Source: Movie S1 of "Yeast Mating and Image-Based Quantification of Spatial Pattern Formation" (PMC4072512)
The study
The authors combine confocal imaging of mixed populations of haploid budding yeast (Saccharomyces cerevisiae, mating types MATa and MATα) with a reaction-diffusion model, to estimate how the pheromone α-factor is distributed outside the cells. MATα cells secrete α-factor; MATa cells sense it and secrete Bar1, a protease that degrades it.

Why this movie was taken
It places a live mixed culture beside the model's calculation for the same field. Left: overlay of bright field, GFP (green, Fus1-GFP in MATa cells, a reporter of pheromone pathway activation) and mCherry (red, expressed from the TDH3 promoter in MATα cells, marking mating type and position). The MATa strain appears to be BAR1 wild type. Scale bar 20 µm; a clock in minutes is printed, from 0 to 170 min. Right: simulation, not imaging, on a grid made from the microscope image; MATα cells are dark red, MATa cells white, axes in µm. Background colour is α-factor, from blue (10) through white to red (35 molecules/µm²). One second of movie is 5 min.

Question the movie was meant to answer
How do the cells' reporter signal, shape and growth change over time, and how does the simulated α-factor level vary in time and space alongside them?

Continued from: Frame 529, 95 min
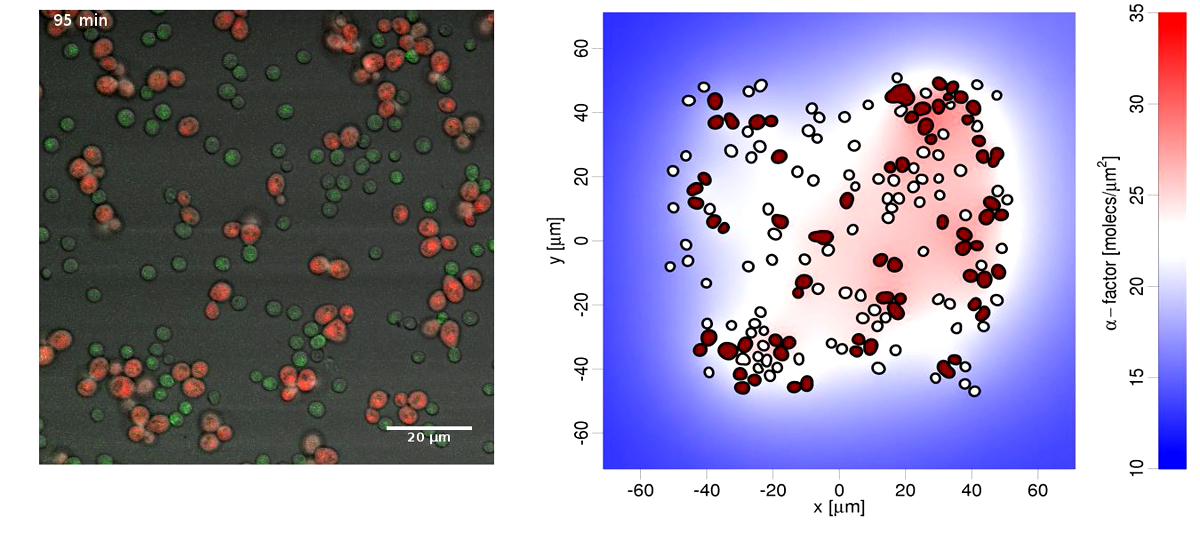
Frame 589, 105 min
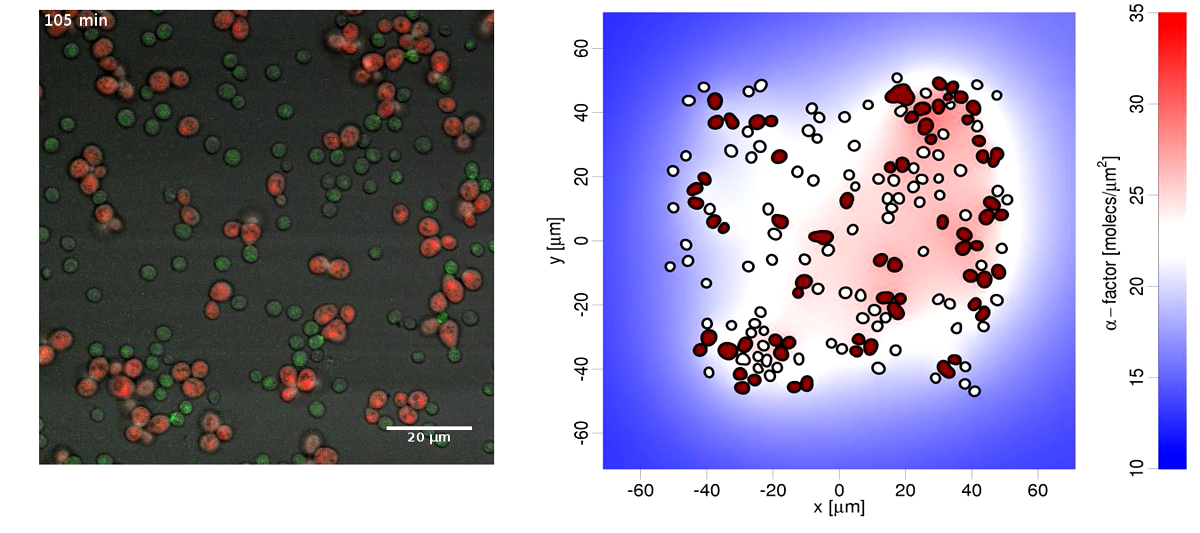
The MATa cell beside the MATα trio is focusing its secretion: its Fus1-GFP, an arc along the facing rim at 95 min, is now gathered into bright spots where it meets its partner. The wedged MATa cell's contact focus also strengthens. Elsewhere on the MATα-rich flank, a MATa cell at the end of a MATα group begins to collect Fus1-GFP on the side touching its partner, and the tapered MATα cell narrows further toward a MATa cell whose facing edge is just starting to brighten. These are probably prospective mating sites maturing from broad polarity into small zones. No pair has visibly fused.

Most other MATa cells stay round, and their small Fus1-GFP dimming does not show lost signalling. The isolated MATα cell still narrows toward its MATa neighbour, which has no matching Fus1-GFP polarity, so that courtship looks one-sided.

The modelled α-factor pool does not change from 95 to 105 min: secretion and loss balance, with about 26-27 molecules/µm² in the core. The focusing therefore cannot follow a modelled change in the shared pool.

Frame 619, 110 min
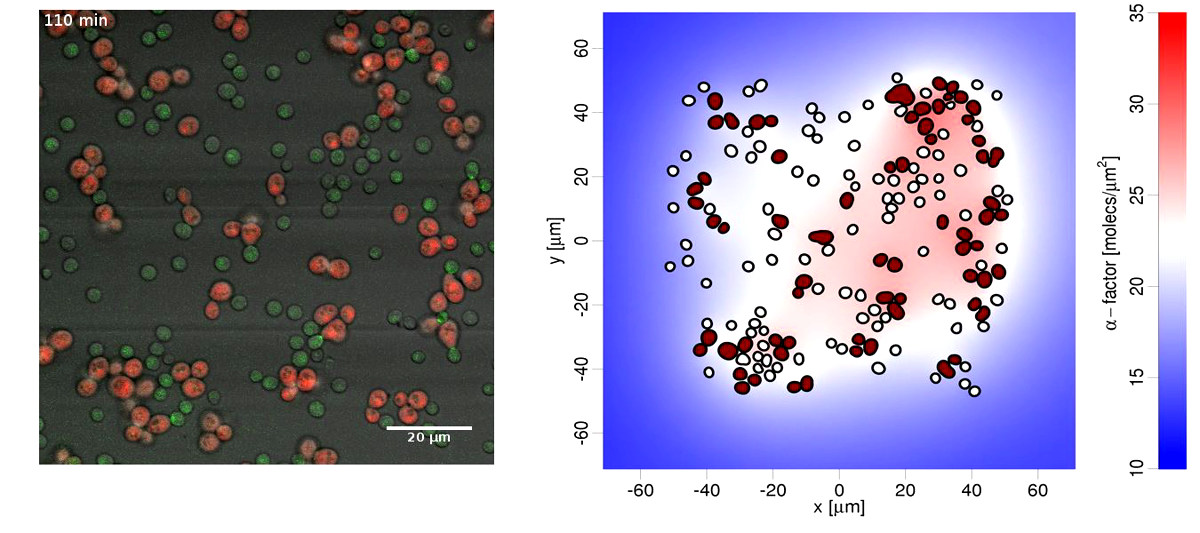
Courtship has probably produced its first zygote. At the edge of the field, a bright MATa cell beside MATα cells abruptly fills with mCherry between 105 and 110 min. TDH3-driven mCherry is made only in MATα cells, so cytoplasms have most likely mixed. The cell is cut off by the field edge and its join is hidden, so overlap cannot be fully excluded.

Other contacts become more local. The MATa cell beside the MATα trio draws its Fus1-GFP into a compact spot, and its MATα partner tapers toward it. On the MATα-rich flank, the MATa cell at the end of a group is becoming pear-shaped, with Fus1-GFP at the end touching its partner. Probably Cdc42 has settled at these contacts and actin cables are delivering Fus1-bearing vesicles there, ready for local wall removal. The tapering MATα cells suggest reciprocal polarisation to a-factor. In these pairs, GFP and mCherry are still separate.

Unpaired MATa cells stay round with diffuse Fus1-GFP. The modelled pool is unchanged, so this focusing does not follow a shift in average α-factor; contact or very local pheromone more likely guides it.

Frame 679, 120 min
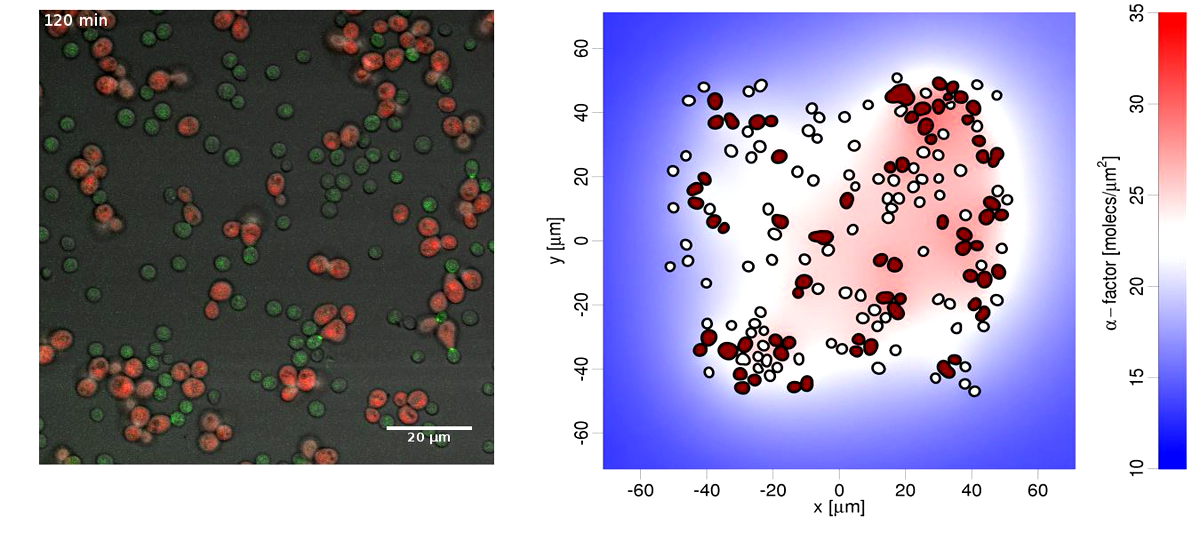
Partner-directed secretion is now established in several MATa cells. The MATa cell beside the MATα trio keeps bright Fus1-GFP on the edge facing its partner. At 115 min it also shows spots inside the cell, probably Fus1 in secretory or endocytic compartments, but by 120 min the signal sits mainly at the contact. On the MATα-rich flank, the wedged MATa cell keeps its focus, the pear-shaped MATa cell carries a brighter focus at its narrow end, and a strong new focus sits at the tip of the pear-shaped MATα cell, where it meets a MATa cell. The trio's MATα partner ends in a sharper point too, so both mating types are growing toward joins. Fus1 at such sites probably prepares for wall removal, but GFP and mCherry remain separate in these pairs; the likely zygote at the field edge keeps both.

The isolated MATα cell sharpens toward its MATa neighbour, which still lacks a facing focus. Unpaired MATa cells stay round and diffuse.

The modelled α-factor begins another small step at the 120 min mark, rising by about 0.3 molecules/µm² equally across the field, too small and broad to explain responses confined to contacts.

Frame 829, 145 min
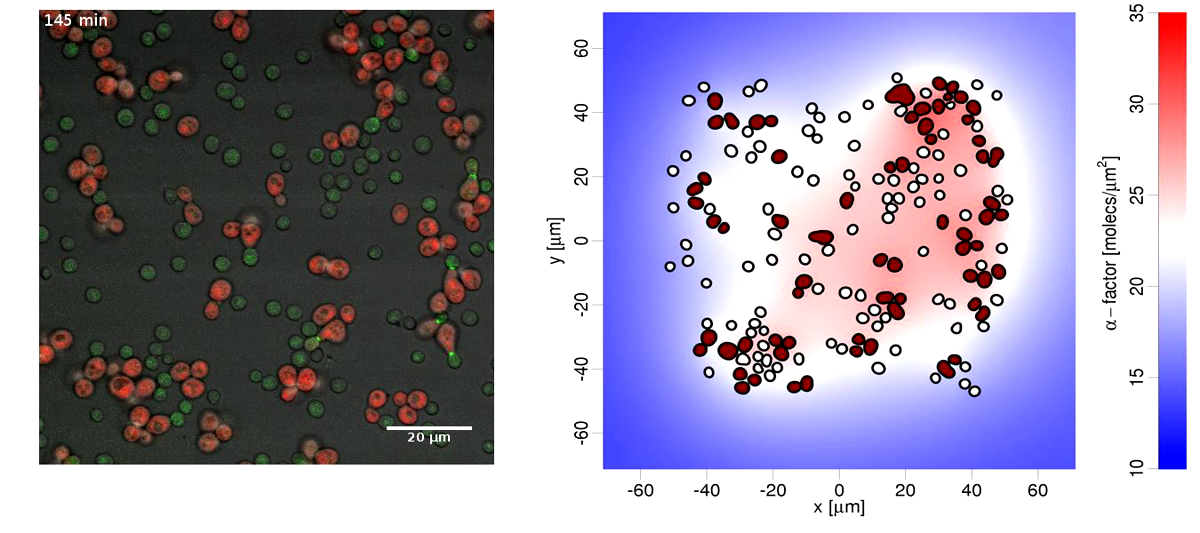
Cell fusion is spreading through the paired cells. On the MATα-rich flank, the pear-shaped MATa cell gains mCherry by 130 min and its MATα partner loses some, while the bright Fus1-GFP focus still marks the join. By 140 min Fus1-GFP is also rising inside the former MATα half. The trio follows: its MATa cell keeps an intense contact focus through 140 min, its partner's tip narrows into the join, and by 145 min the MATa cell has clearly gained mCherry. Because only MATα cells make mCherry, walls and membranes most likely opened and cytoplasms mixed, each within about five to ten minutes. Soluble protein can mix quickly even through a small pore. Nuclear fusion cannot be seen.

The flank's pear-shaped MATα cell draws out further toward its partner, the wedged cell keeps its focus, and another drawn-out MATα cell meets a new focus by 140 min; none has clearly mixed. Unpaired MATa cells stay round.

Modelled α-factor completes its small rise, under 0.5 molecules/µm² everywhere, by about 122 min and is then flat to 145 min. The model's cells stay separate, so fusion itself is not represented.

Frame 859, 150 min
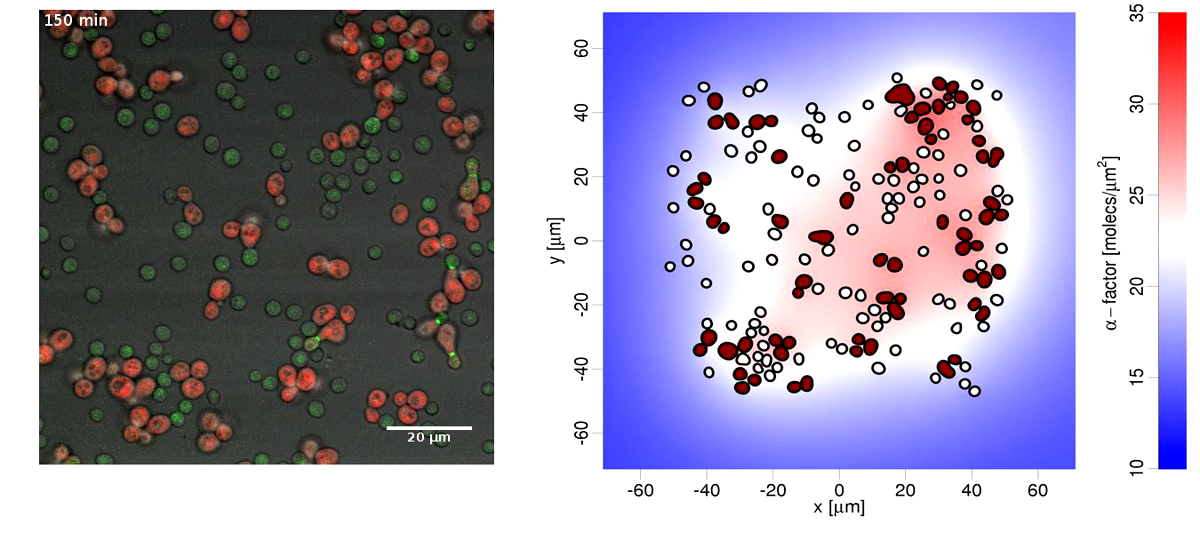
A further pair has fused. Between 145 and 150 min, the MATa cell at the drawn-out tip of the pear-shaped MATα cell fills with mCherry while its partner dims, and the Fus1-GFP focus stays at the join. That MATa cell had held a focus since about 115-120 min, so wall removal probably took about half an hour.

The trio pair behaves as a fused cell: its former MATa half keeps mCherry, and its Fus1-GFP focus still marks a narrow neck. In the older zygote on the same flank, more mCherry enters the former MATa half, more Fus1-GFP appears in the former MATα half, and the focus at the join is weakening. Its neck probably widens as remaining wall is remodelled.

The wedged MATa cell and the other drawn-out MATα cell's partner keep bright contact foci without added mCherry. The isolated tapered MATα cell still points at a MATa cell with no facing focus and no mCherry. Unpaired MATa cells stay round. Modelled α-factor starts a barely perceptible fall at the 150 min mark, uniform and about 0.1-0.2 molecules/µm², so these fusions reflect local progress at contacts rather than a pheromone surge.

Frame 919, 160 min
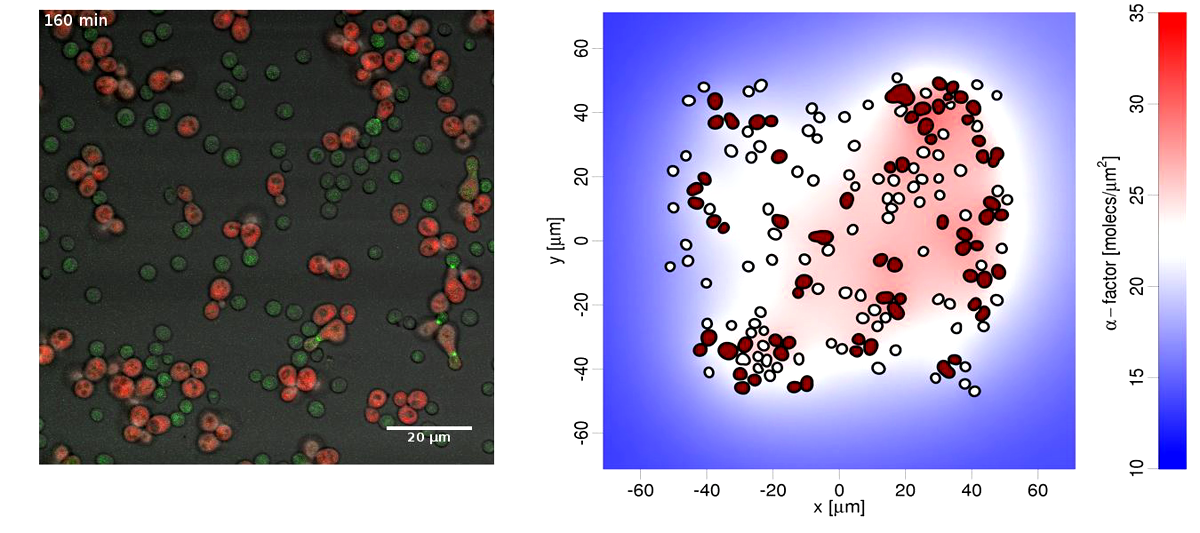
Mating on the MATα-rich flank is moving from cell fusion to zygote remodelling. In the elongated zygote that mixed first on this flank, the bright Fus1-GFP band at the join fades by 155 min and is almost gone by 160 min, about 25-30 min after mixing began, leaving a continuous body with both signals throughout. Fus1-GFP keeps accumulating in the former MATα half, so the protein is no longer held at the fusion site. The neck has probably opened, letting Fus1 spread or be endocytosed.

The partner at the pear-shaped MATα cell's tip keeps mCherry, confirming that fusion. There and in the trio zygote, both fused more recently, a Fus1-GFP focus remains at a narrow neck.

The other drawn-out MATα cell on this flank and the wedged MATa cell still meet at bright Fus1-GFP foci without clear mCherry in the MATa cells. In the dense MATα cluster, another MATa cell strengthens Fus1-GFP on the side facing a tapered MATα cell. The isolated tapered pair remains unfused, and unpaired MATa cells stay round. Modelled α-factor is steady after its slight fall, so it does not explain these local transitions.

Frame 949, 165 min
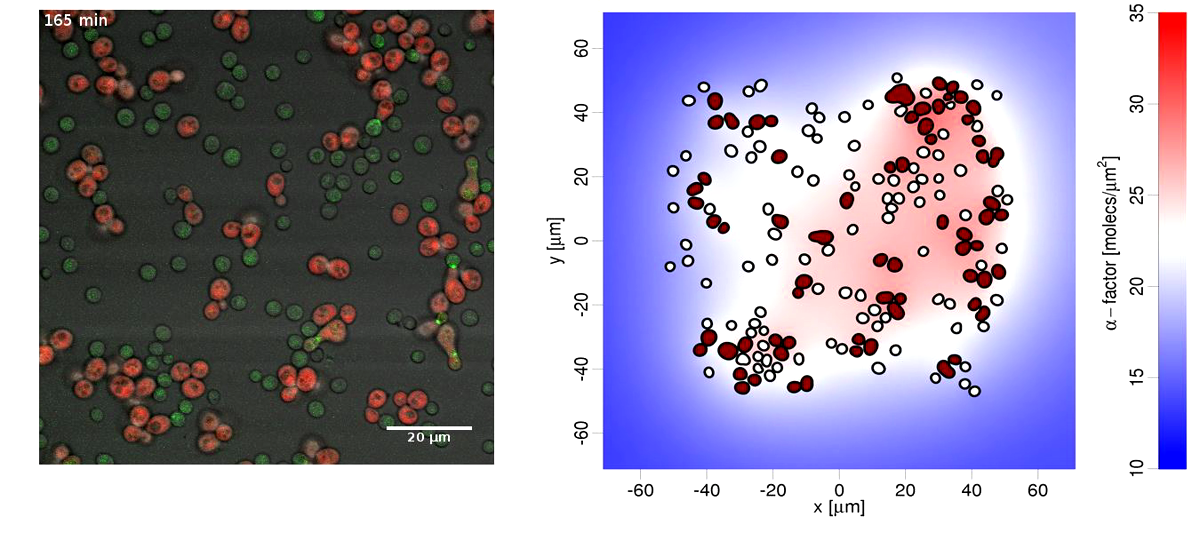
Another pair fuses. The small wedged MATa cell on the MATα-rich flank gains mCherry by 165 min, and its bright Fus1-GFP focus remains at the join with its MATα partner. That focus was clear by 85 min, so this pair stayed polarised for about 80 min before its cytoplasms mixed. Early alignment does not guarantee prompt fusion.

Older zygotes keep remodelling. The trio zygote carries mCherry in its former MATa half and a focus at a neck that has not clearly widened, but Fus1-GFP now also rises in its MATα half. The pair at the pear-shaped MATα cell keeps its focus. The elongated zygote stays continuous, without its former band. Cytoplasmic mixing is evidently fast, whereas Fus1 leaves the neck more slowly, probably because the wall must be rebuilt as Fus1 is dispersed or endocytosed.

The isolated tapered MATα cell still points at its MATa neighbour, which shows no added mCherry. Unpaired MATa cells stay round. One MATα cell shifts by about a cell diameter beside its group. Yeast do not crawl, so this is passive displacement, not courtship. Modelled α-factor is steady, with secretion balancing loss.

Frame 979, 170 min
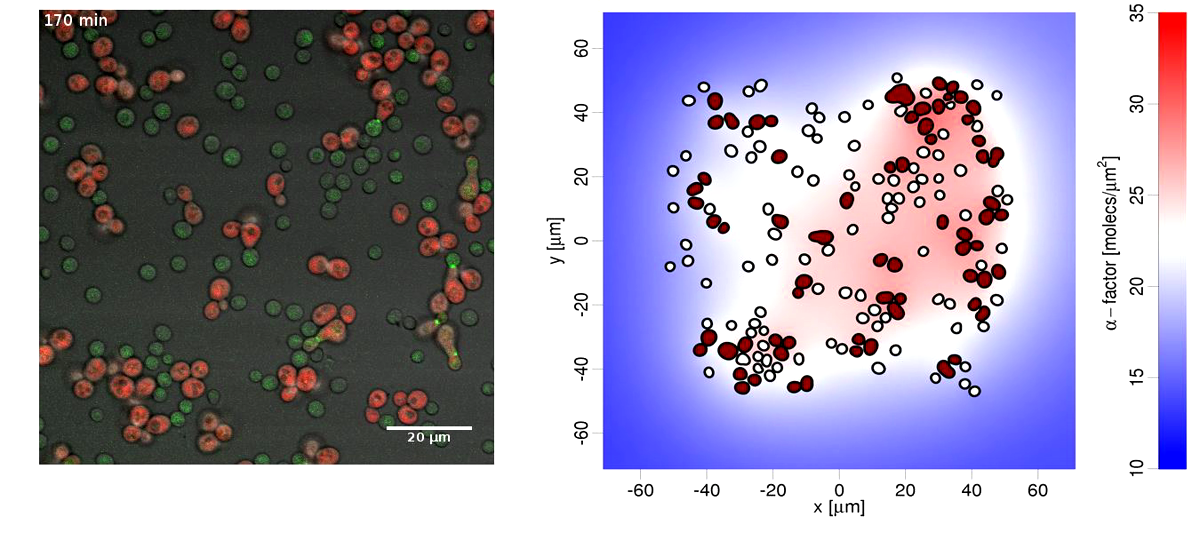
The zygotes are still remodelling their necks, and no new pair has visibly mixed cytoplasm. The trio zygote's Fus1-GFP focus is dimmer and more spread along the neck than at 165 min, while Fus1-GFP continues to rise in its former MATα half. At about 25 min after mixing, this may be the start of the dispersal already seen in the elongated zygote at a similar age. The pear-shaped pair keeps a compact focus, the newly fused wedged cell keeps mCherry and its focus, and the elongated zygote remains continuous without its former band.

The other drawn-out MATα cell still meets a bright Fus1-GFP focus, but its MATa partner shows no clear mCherry; fusion there probably awaits wall removal. The isolated tapered MATα cell still points at a MATa cell that has gathered no Fus1-GFP on the facing side, so that pair may lack reciprocal polarity.

Modelled α-factor is steady. By the end, unpaired MATa cells are larger but remain round even inside its highest zone, while strong Fus1 foci and fusions occur only at contacts. Shared α-factor may prime these cells, but partner contact, or a very local signal the broad map does not resolve, probably determines who mates.

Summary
MATα cells secrete α-factor, MATa cells sense it and degrade it through Bar1, and touching partners can then mate. In the model, α-factor saturates the scale within about a minute, falls steeply at 30 min, rises at 60 min, falls slightly at 90 min, and makes still smaller shifts at 120 and 150 min. Each change begins abruptly on a 30 min mark, settles within about three minutes and is then flat, so these are probably stepwise model inputs. After 60 min the shifts are nearly equal everywhere, and a broad gradient remains, highest around the dense MATα cells.

MATa cells begin round with faint Fus1-GFP. It rises in most of them, clearly from about 35-40 min, and levels off by about 85 min. From 80-85 min, Fus1-GFP concentrates at some partner contacts and MATα cells taper toward them, suggesting reciprocal polarised secretion. mCherry then appears in MATa cells, most likely through cell fusion: at the field edge by 110 min, on the MATα-rich flank by 130 min, in the trio pair by 145 min, and in two more flank pairs by 150 and 165 min. By 170 min one zygote has lost its Fus1-GFP band, while others keep foci at narrow necks. Most MATa cells remain unmated, and several MATα cells bud.

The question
The movie answers it partly. Diffuse Fus1-GFP rises over the first 85 min (0 versus 60 min) and becomes focal at contacts (120 and 170 min). Projection-like shapes appear only in contacting pairs. Unpaired MATa cells stay round and mostly unbudded but widen by roughly a fifth, consistent with growth during G1 arrest but not proving it. Modelled α-factor changes earlier and more broadly (0, 30, 60, 90 min), then barely changes while foci and fusions appear (95-170 min); Fus1-GFP does not follow its steps at 30 or 60 min. Most fusions lie on the MATα-rich flank, but contacts are also common there, so exposure and proximity are confounded. Background drift and overlap limit reporter comparison, and α-factor is calculated rather than measured.

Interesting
1. MATα partners usually taper visibly while most MATa partners stay rounder until fusion, although one MATa cell on the flank becomes pear-shaped before it fuses. MATα cells may do more of the growing toward the join, perhaps because Bar1 limits MATa exposure. Confidence is moderate. Compare *bar1Δ* MATa cells and image a polarity marker, such as Bem1, in both types.

2. The delay from a visible Fus1-GFP focus to mixing varies: about 25-35 min in two flank pairs, about 80 min in the wedged pair. An isolated MATα cell tapers toward its MATa neighbour from about 95-100 min, but that cell never gathers Fus1-GFP facing it and never mixes. Missing reciprocal polarity may explain the isolated pair, and slow wall removal the wedged one. Confidence is moderate for the delays, low for the causes. Track both cells in three dimensions with wall dye and Fus2, and test *fus1* or *fus2* mutants.

3. Fus1-GFP leaves one zygote's neck about 25-30 min after mixing, having begun to enter the MATα half about 10 min after mixing. The trio's focus starts to fade at a similar age, so the foci that remain may simply be in younger zygotes. Confidence is moderate. Combine photobleaching and neck-width measurements with endocytosis inhibition.

